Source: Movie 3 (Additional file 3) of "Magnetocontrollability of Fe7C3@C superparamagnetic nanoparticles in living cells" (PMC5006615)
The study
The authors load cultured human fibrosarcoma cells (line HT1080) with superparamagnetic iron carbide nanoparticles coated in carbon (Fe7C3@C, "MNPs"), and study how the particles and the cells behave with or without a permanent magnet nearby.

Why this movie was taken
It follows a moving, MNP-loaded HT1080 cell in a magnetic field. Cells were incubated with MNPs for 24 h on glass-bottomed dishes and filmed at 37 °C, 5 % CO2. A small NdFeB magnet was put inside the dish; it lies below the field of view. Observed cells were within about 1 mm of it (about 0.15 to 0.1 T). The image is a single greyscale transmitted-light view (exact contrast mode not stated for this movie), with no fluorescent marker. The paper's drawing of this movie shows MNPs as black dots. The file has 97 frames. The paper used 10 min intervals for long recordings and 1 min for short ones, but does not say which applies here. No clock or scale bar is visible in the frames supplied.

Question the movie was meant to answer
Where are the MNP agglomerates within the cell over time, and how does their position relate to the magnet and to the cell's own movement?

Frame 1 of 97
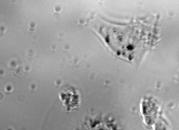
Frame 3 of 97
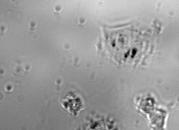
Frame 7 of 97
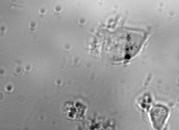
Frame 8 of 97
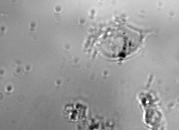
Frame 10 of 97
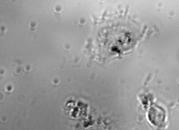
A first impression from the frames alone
Load keeps its magnet-facing side while the cell turns repeatedly. Seen: front and rear swap several times, yet the largest agglomerate stays between the cell centre (later the visible nuclear ring) and the magnet-facing margin. A load that was front-sided becomes rear-sided without changing side relative to the magnet. Inference: the pull biases load position without steering the cell. Ordinary rear or perinuclear clustering explains this poorly, but an intrinsic cell asymmetry that does not turn with the front could give the same result. This is one cell in one field direction.

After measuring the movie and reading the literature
Iron particles stay on cell's magnet side
In one crawling cancer cell loaded with magnetic particles, the main particle clump stays on the side of the nucleus facing the magnet while the cell changes direction, which is exactly what the authors made the movie and its drawing to show; whether the magnet causes it is not tested here.

What cannot be tested comes first. Whether the magnet causes the sidedness needs the magnet moved during recording, or turning cells without a magnet, or centrosome labels. None of the supplied movies offers these. What follows is one cell in one field direction.

The observation is real. In every sampled frame from 31 to 97 (23 of 23) the largest clump lies on the magnet side of the nucleus, between 39 and 10 degrees left of straight down, resultant length 0.99, and at least 0.94 after adding 4-pixel reading error (hand-read). Nuclear motion varied more (resultant 0.55); the clump was on the leading side in 8 and trailing side in 4 of 17 moving samples. It sits near the nucleus, at times with a broad lamella beyond it. By eye, scattered dots gather into the lower row between frames 1 and 25; my automatic measure of this also counted ruffles, so its numbers are not used.

Magnetic bias is the likelier cause, about 60 %, but evidence goes both ways. For: in Movie 5, three cells have their loads low or lower-left in later frames after a more scattered start (by eye); Figs 5b and 6 show load on the magnet side of the nucleus in all three loaded cells displayed, against a ring round the nucleus without a magnet in Fig. 5a, though these are selected stills. Against: in Movie 4, with the magnet below and a heavier load, clumps lie along the upper edge for roughly frames 16-46. In Movie 2, without a magnet, one cell kept its load left of the nucleus in 16 of 16 samples (resultant 0.93), though it did not turn. Intrinsic cell asymmetry therefore stays at about 35 %. 'Without steering the cell' cannot be judged from one cell.

The finding is not new. It is the title of the movie file: agglomerates 'keep their position in the magnet-proximal side of the cell independently of the direction of cell motility'. Fig. 3 draws this cell at eight times with motion arrows and dots on the magnet side. The Results add that active cells show less of it, which may cover Movie 4. Among later papers I opened, PMC6364403 reports alignment along field lines and PMC7555211 particle-filled endosomes gathering at magnetic poles.

What remains is a measured angle for the authors' own example, and two cautions: one unmagnetised cell with similar persistence and one magnetised cell with its load on the far side. They weaken the movie as proof of magnetic positioning but are not a new biological result.

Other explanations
1) Intrinsic cell asymmetry (load tied to centrosome/perinuclear organelles that do not turn with the front), ~35 %. FOR: Movie 2, no magnet, right-hand cell keeps load left of the nucleus in 16 of 16 samples, frames 1-61, R=0.93; Movie 4's far-side load. AGAINST: that Movie 2 cell moves steadily (motion R=0.89), so it is not a test of turning; gathering in Movies 3 and 5; Figs 5, 6. Not excluded.
2) Ordinary rear clustering, ~3 %. AGAINST: front-side 8 of 17, rear-side 4 of 17.
3) Tracking or drift artefact, ~2 %. AGAINST: survives 4-px jitter; background spots fixed by eye.

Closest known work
Nearest: PMC5006615 (opened): same cell, movie and claim. Left as new: only the measured angle and the cautions from Movies 2 and 4.
PMC6364403 (passages opened): overlapping authors, same cell line, Fe@C particles line up along field lines inside cells; about alignment, not a side kept through turns.
PMC7555211 (passages opened): particle-filled endosomes enriched about four-fold at micro-magnet poles, with directed motility; different particles and geometry.
PMC12227070 (abstract only): magnetic repositioning of Rab25 vesicles.
PMC12155149 (abstract only): constant field, cytoskeleton-bound particles.

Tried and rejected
Texture segmentation for cell centroids in Movies 3 and 4: merged with neighbours and halos; discarded, Movie 4 judged by eye.
Far-side load fraction: overlay showed ruffles and edges counted; numbers not relied on.
Frame interval: Fig. 3 labels suggest 1 min per frame, Movie 1's Fig. 1 labels about 10 min; unresolved for Movie 3, so no rates.
Movie 5 read by eye only. Movie 6 shows detached, clustered cells, not usable.

